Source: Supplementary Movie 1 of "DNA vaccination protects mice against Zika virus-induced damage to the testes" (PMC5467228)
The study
The authors infect male Ifnar1-/- mice, which lack the type I interferon receptor, with Zika virus (strain PRVABC59, 1 × 10^6 p.f.u. under the skin) and examine testis, epididymis and sperm, with or without earlier immunization with a DNA vaccine encoding the viral prME proteins.

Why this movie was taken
It accompanies the sperm motility measurements. Mice received two intramuscular DNA injections with electroporation, two weeks apart, of either the control vector (pVax1) or the prME vaccine, and were challenged with virus two weeks later. Sperm were collected from the caudal epididymis immediately after euthanasia and filmed on a Leica light microscope; no fluorescent marker is mentioned. The caption names both groups, pVax1 and prME. The first and last frames show different single full-frame fields without labels, so the groups may follow one another, but the order and any switch point are not confirmed. Many frames are repeats (about 213 distinct of 1448). No clock or scale bar is visible in these two frames, and frame interval and scale are not stated.

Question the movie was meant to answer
How do sperm from control-vector and prME-immunized mice move after Zika virus challenge, and do the two groups differ?

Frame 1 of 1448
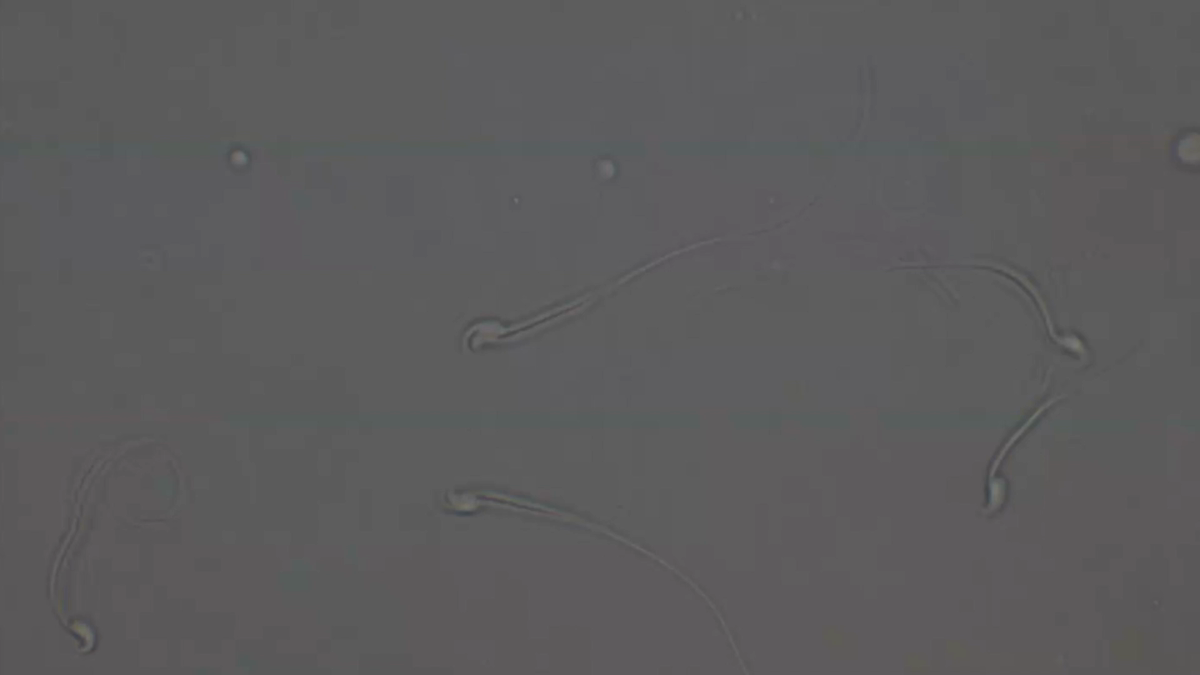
These are mature mouse sperm, released from the caudal epididymis, where they are stored after gaining the capacity to swim. Each of the five or so cells in view carries the hooked head typical of mouse, which holds the condensed nucleus and acrosome, and a long flagellum whose thicker first stretch is the midpiece, sheathed in mitochondria. In sperm generally, dynein motors slide the axonemal microtubules against one another using ATP, from glycolysis along the principal piece as well as from mitochondria, and bicarbonate-driven cAMP and calcium entry through CatSper set the beat.

The experiment asks whether Zika infection, in mice that cannot respond to type I interferon, leaves sperm less able to swim, and whether prior prME immunization preserves that ability. Damage to testis or epididymis could act through faulty sperm formation or poor maturation, which motility alone would not separate.

At this moment the cells are sparse and separate, with heads and tails joined. Two flagella near the middle lie in gentle arcs, while others bend more sharply, one curling back near its tip. These bends could be phases of a beat or fixed postures; faint distal tails may simply be out of focus. One frame cannot establish motility, and the group is unlabelled.

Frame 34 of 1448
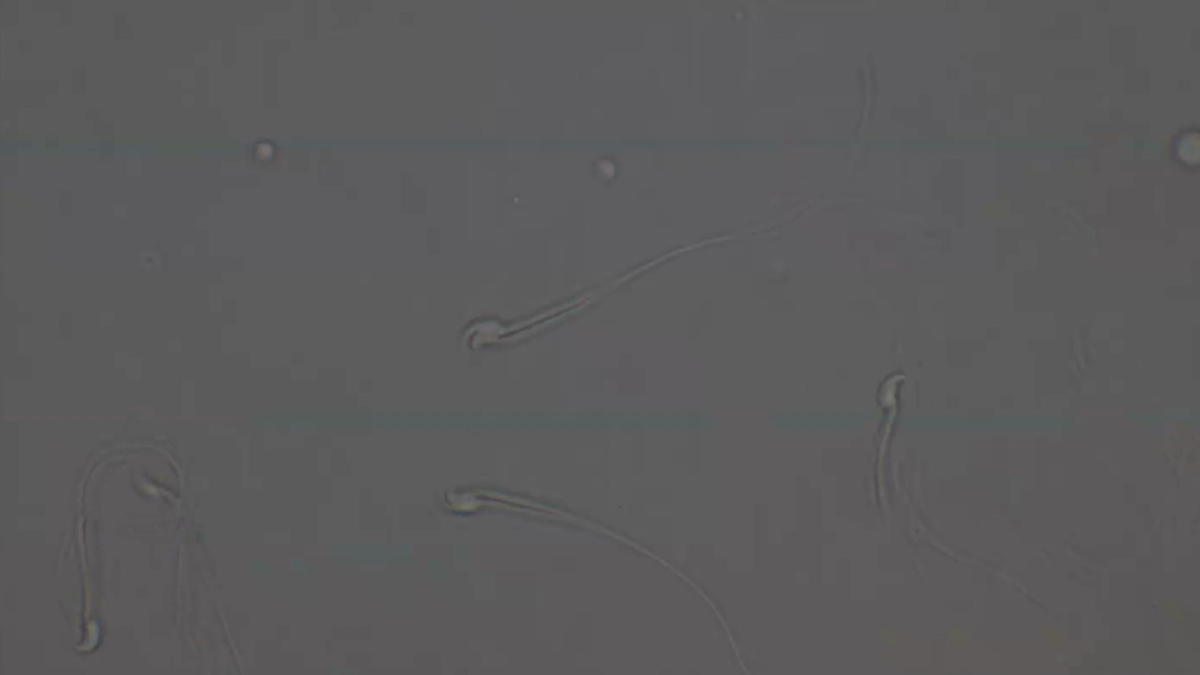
These sperm split into three states: swimming, beating in place and motionless. The two cells at the right were mid-stroke in frame 1. One swims forward out of view, while the other turns through roughly half a circle as its flagellum sweeps from side to side. Such a curved path suggests a beat stronger to one side, perhaps set by calcium or by contact with the glass. A third swimmer enters from below and reaches the tail of the lower-left sperm. The slight drift of a nearby particle is far too small to explain these paths.

The lower-left sperm rocks its head and flexes its midpiece but gains no ground, so its dynein motors probably still work while something, perhaps adhesion, holds it. The two central sperm keep the same gentle arcs throughout, so these are fixed postures. Adhesion alone would leave the tail beating, so their axonemes have probably stopped, through death, lack of ATP or quiescence. With the group unlabelled, this mix cannot be tied to vaccination.

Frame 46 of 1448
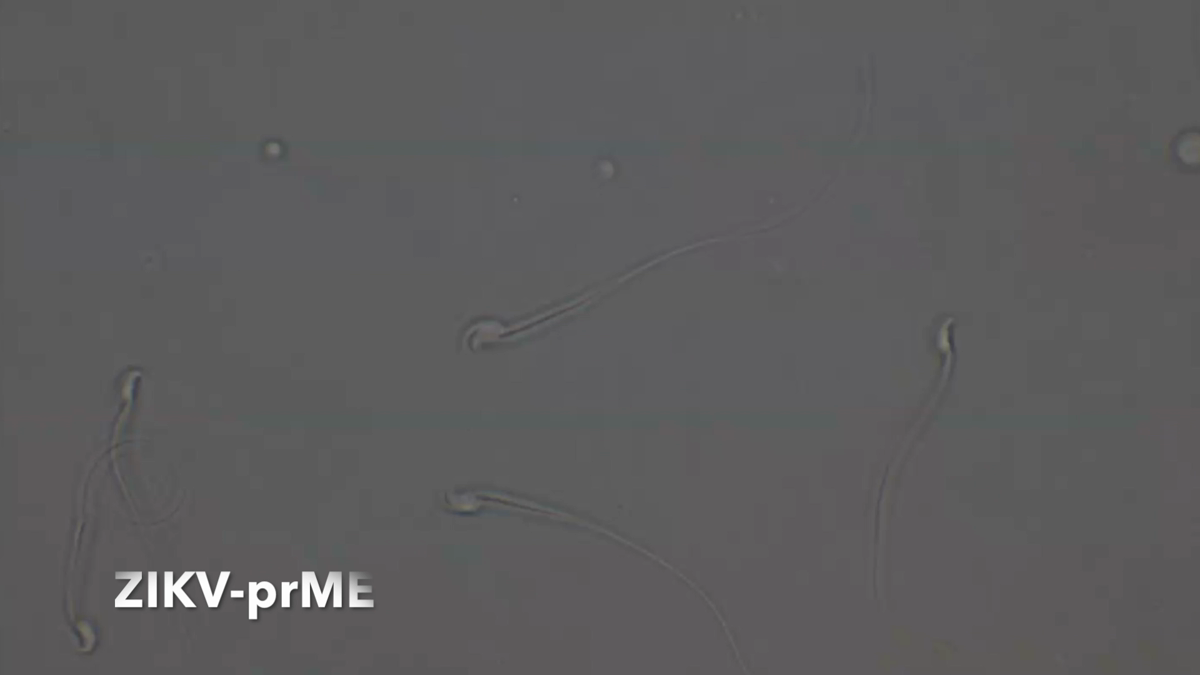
These sperm come from prME-immunized, virus-challenged mice: the caption now reads ZIKV-prME, and the unbroken field places the earlier observations in this group too.

Two cells convert flagellar beating into forward progress. The right-hand sperm, which had been turning, now advances head first while its midpiece bends first one way and then the other. The swimmer from below crosses the tail of the lower-left sperm and keeps going, its proximal flagellum also reversing its curve. Such alternating bends probably mean that dynein activity switches between opposite sides of the axoneme, with enough ATP to sustain it. Its passage argues against firm sticking between these two cells.

The lower-left head stays in place while its midpiece shifts slightly, consistent with tethering, though the overlapping tails hide its distal beat. The central pair keep their arcs. Some sperm in this group therefore swim progressively, but any vaccine effect needs the pVax1 comparison.

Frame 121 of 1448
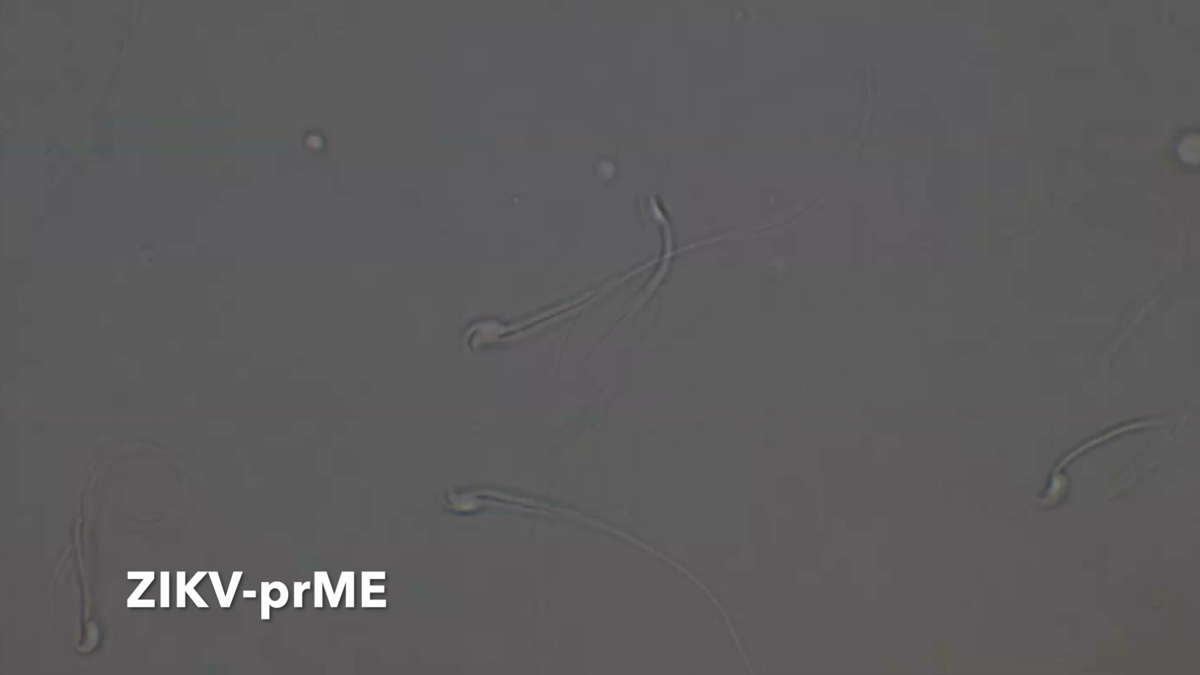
Sperm in this prME group use beating flagella in two ways: some travel, while another circles. The right-hand cell, heading up at first, swings clockwise through rather more than half a turn to face down and back toward the field's centre, so what I called its forward progress was part of a loop. Its hook stays on the inside of the turn, as if the cell keeps the same face toward us. In other mouse sperm, those that do not roll about their long axis turn an uneven beat into a circular path (PMC4354980), which probably applies here.

The swimmer that crossed the lower-left cell leaves head first past the upper edge. A newcomer enters from below and crosses the tails of both central sperm, its midpiece bending and straightening as it goes. Those tails keep their arcs, which supports calling the pair immotile; the newcomer may simply pass at another depth.

The lower-left sperm, now clear of its neighbour, still flexes its midpiece while its head pivots in place, but its distal flagellum stays looped. That loop could waste thrust, alongside any tethering.

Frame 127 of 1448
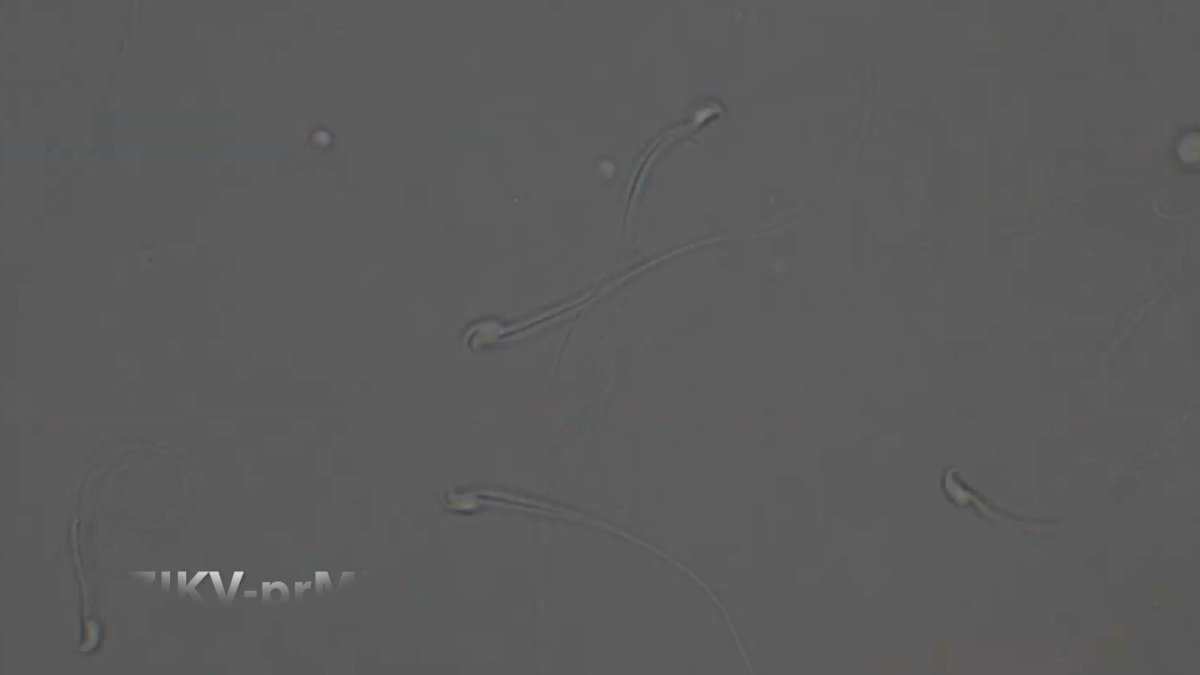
Two motile sperm complete opposing bends within these few frames, supporting alternating dynein activity along the axoneme. The newcomer's midpiece reverses its curve as its head yaws from up and left to up and right. It gains some ground past the upper central sperm, whose tail keeps its arc.

The circling cell also reverses its midpiece bend, passing through a nearly straight shape, while its head travels left and swings another quarter-turn clockwise. Its beat is therefore not locked to one side; its looping path more likely comes from unequal opposing bends that rolling does not average out. Part of this last swing may be head yaw within the stroke, and its hidden distal tail probably lies out of focus.

The lower-left head pivots in place as its midpiece bows and recovers, favouring tethering. Its distal loop persists, so propulsive bending may fail to spread along the whole tail. The central pair stay still. The fading label marks no change of sample.

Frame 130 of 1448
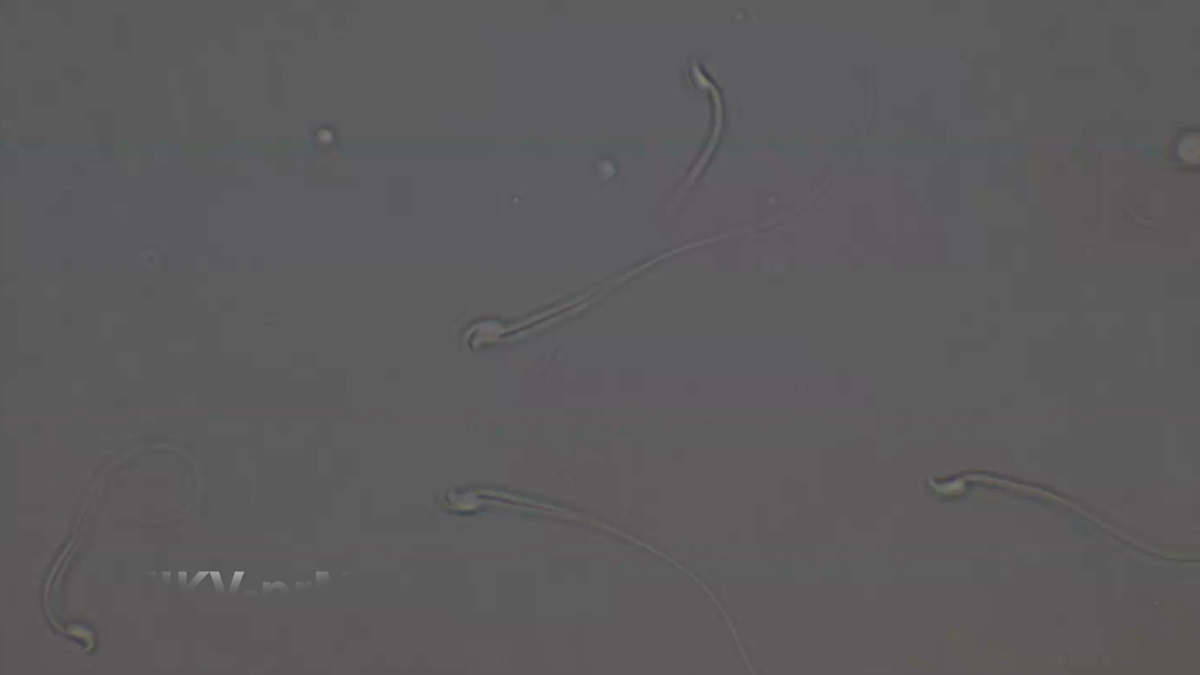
All three motile sperm are in a new phase of their beat, and the circling cell now gives the clearest sign of a wave along the axoneme. Its longer visible flagellum bows one way near the head and the other way farther back. Such an S-shape is what results when dynein activity on opposite sides is staggered along the tail and bends pass toward the tip, though this still shape does not show the bend moving. Its head swings back counterclockwise to face left, so part of the clockwise turn I last described was yaw within a stroke.

The newcomer reverses its midpiece bend again, its head yawing up and left as it gains ground, so it alternates strokes while progressing. The lower-left sperm bows its midpiece strongly and pivots its head, yet stays in place; its distal loop shifts without unwinding, consistent with active proximal bending but poor propagation. The central pair remain still.

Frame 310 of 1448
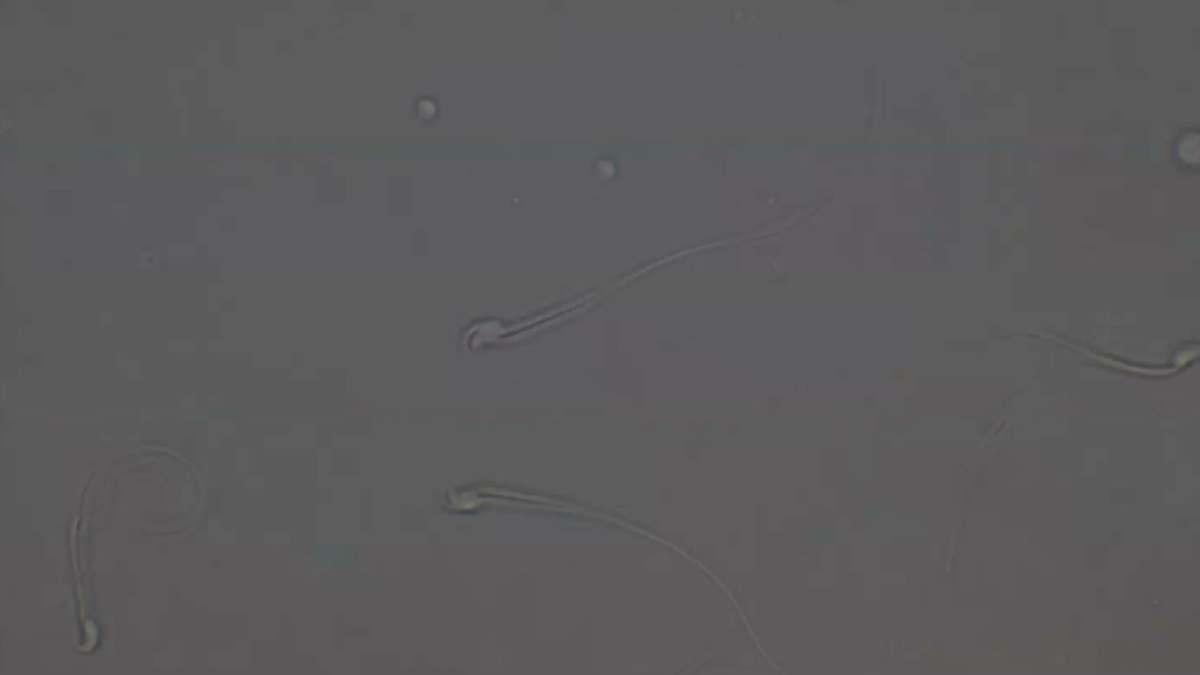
Motile sperm now stream through this prME field in many directions, while the circling cell stays and keeps looping. The newcomer swims out past the upper edge. The circler completes about one and a half further clockwise turns, taking roughly 100 to 120 frames for each, and has just come round to the right edge again. Its hook lies on the inside of the loop wherever it can be read, so it probably never rolls, and its unequal bends turn it steadily instead of cancelling out.

Others enter from the left, top and bottom; at one point four swimmers share the view, their heads pointing in different directions. A free particle meanwhile drifts only slightly, so axonemal beating, paid for by ATP, must drive this traffic. One swimmer from the left carries a bright bead about a midpiece length behind its head. This is probably a cytoplasmic droplet, a remnant that migrates from the neck to the annulus as sperm mature in the epididymis (PMC4554921); it does not stop this cell swimming.

The central pair keep nearly the same arcs, and the lower-left sperm beats in place around its persistent distal loop. Motile cells pass quickly while immotile ones stay, so a single view underestimates the swimmers. Still, this traffic is not a motile fraction, and pVax1 remains unseen.

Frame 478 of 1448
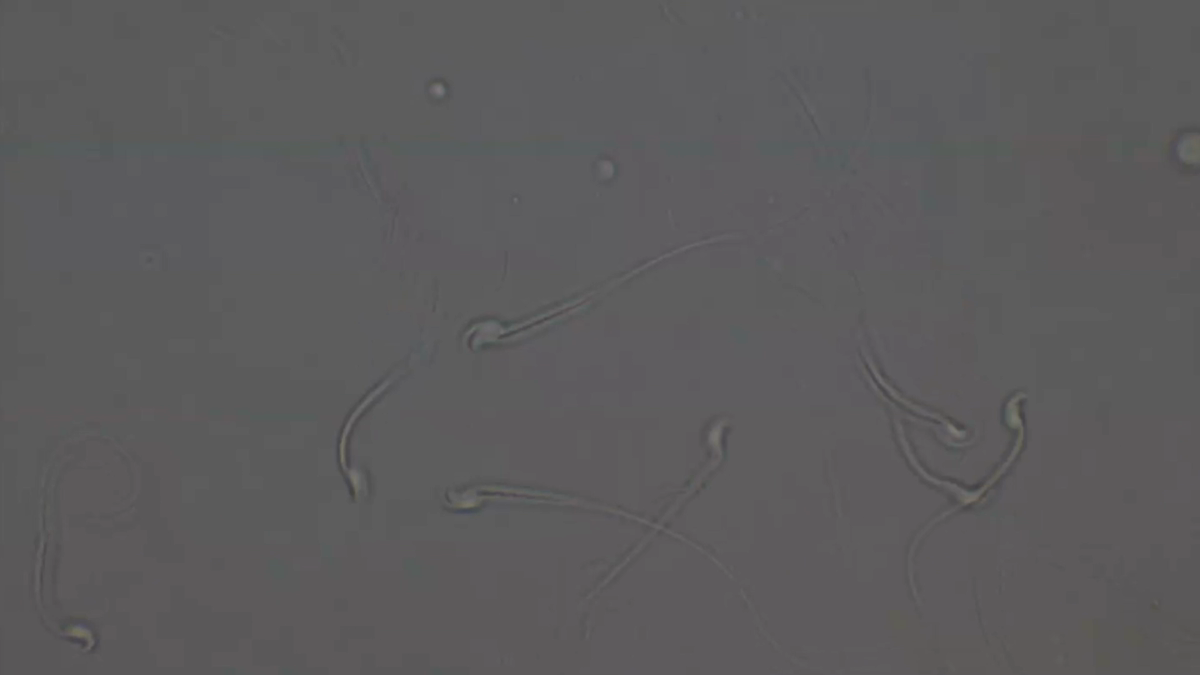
Swimmers keep arriving in this prME field: four of the five free sperm now in view have entered since the last note, while the fifth is the resident circler. That cell has looped clockwise about one and a half times more and now points up at the right, its hook still on the inside of the turn, so its turning bias is stable and not a passing response. Two newcomers heading down and right meet it there, with one head over its midpiece. The frames do not show whether they touch; crossing paths alone could produce this overlap.

Of the other newcomers, one enters at the lower edge and swims up across the lower central sperm's tail, while another heads down past the pair from above. A further swimmer, blurred and carrying a bead behind its midpiece, probably a cytoplasmic droplet, crossed the upper central sperm's tail and left below. That tail kept its arc, which supports passage at another depth. The central pair remain immotile, so being in the same medium as active neighbours does not restart them; their defect probably lies within each cell.

The lower-left sperm still pivots about its head and bows its midpiece deeply. Its distal loop shifts but persists, so beating continues without progress.

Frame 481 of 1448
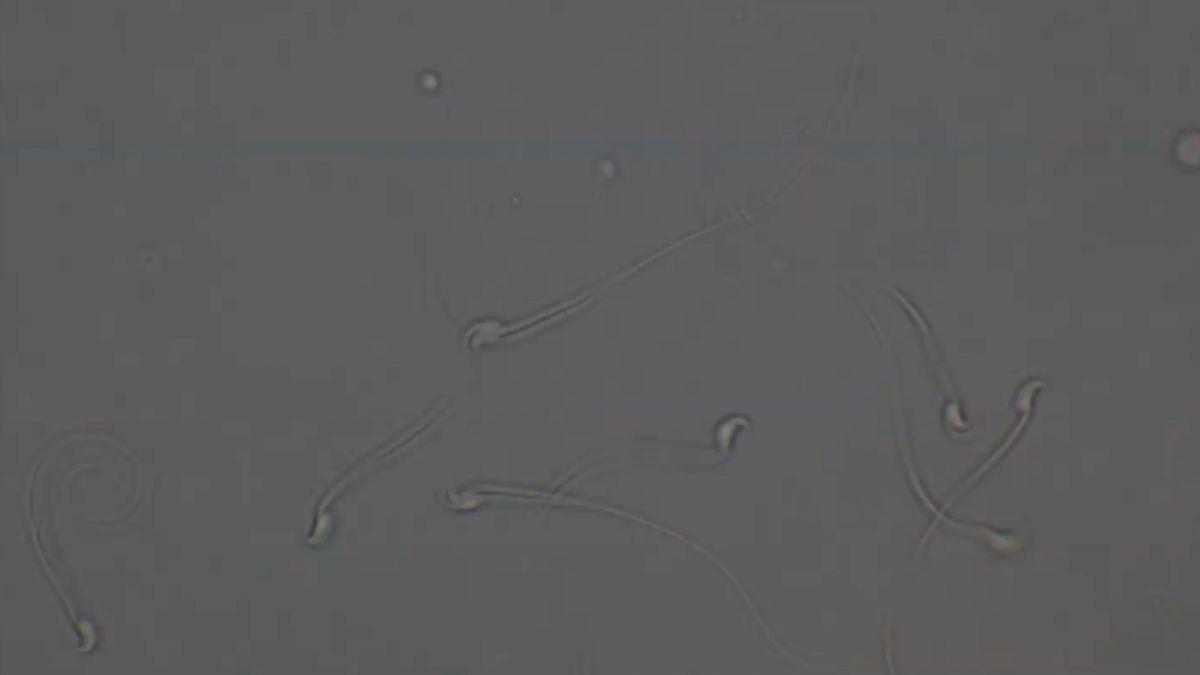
Neighbouring sperm keep independent beats even where they overlap. Of the three at the right, the lower downward-heading cell carries its head clear of the upward-pointing sperm's midpiece. The latter edges upward as its midpiece straightens, so firm agglutination between these two is unlikely, though brief contact remains possible. The third reverses its midpiece bend and yaws its head downward without clear net gain, a stroke seen mid-cycle.

Beat phase and progress also separate elsewhere. The swimmer below the upper central sperm unbends its midpiece, swings its head down and left, and gains ground. The one beside the lower central sperm instead bends sharply behind its head and sweeps its flagellum upward across that cell's tail, with little advance; the crossed tail keeps its arc.

The lower-left sperm's distal loop now resolves as a coil of about a full turn or more, while its midpiece straightens and its head pivots downward. Proximal dynein activity therefore persists, but the distal axoneme is probably coiled and contributes little thrust.

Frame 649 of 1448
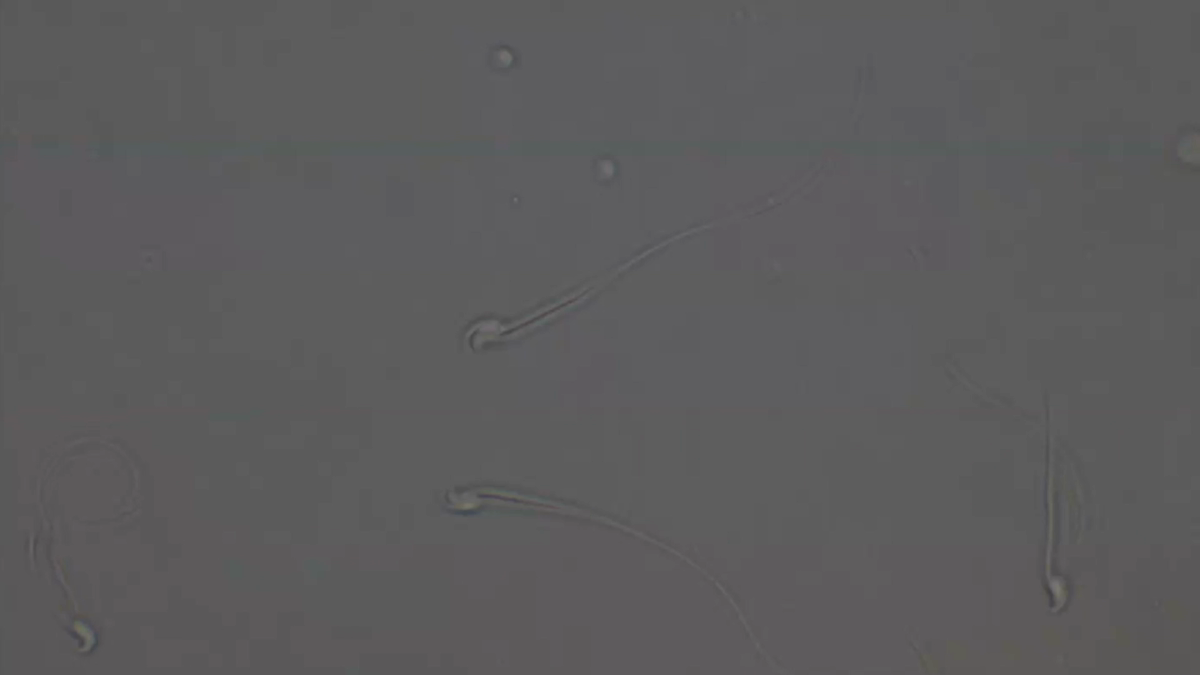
Swimming sperm in this prME field pass close to the non-progressing cells without being held by them. The cell that had been swimming down and left passes the tethered sperm's head and slips out at the left edge. Later, a bead-bearing swimmer enters from below, runs over the lower central sperm's head and midpiece, and continues beside that cell's tail to the lower edge. It may be following the flagellum, or just passing at another depth. Either way, the central pair keep nearly the same arcs, so passing neighbours neither restart nor dislodge them.

The four travelling swimmers seen earlier have gone. The one sperm still swimming, heading down at the right, is the circler: it has made about six clockwise loops since the movie began without leaving the area. A non-rolling cell with an uneven beat thus stays local, while progressive cells pass through. The emptier view reflects cells leaving faster than they arrive, not loss of motility.

The tethered sperm's midpiece still bows and its head pivots while its distal coil persists. Its doubled midpiece outline is probably two blended moments of a beat, consistent with continuing proximal dynein activity.

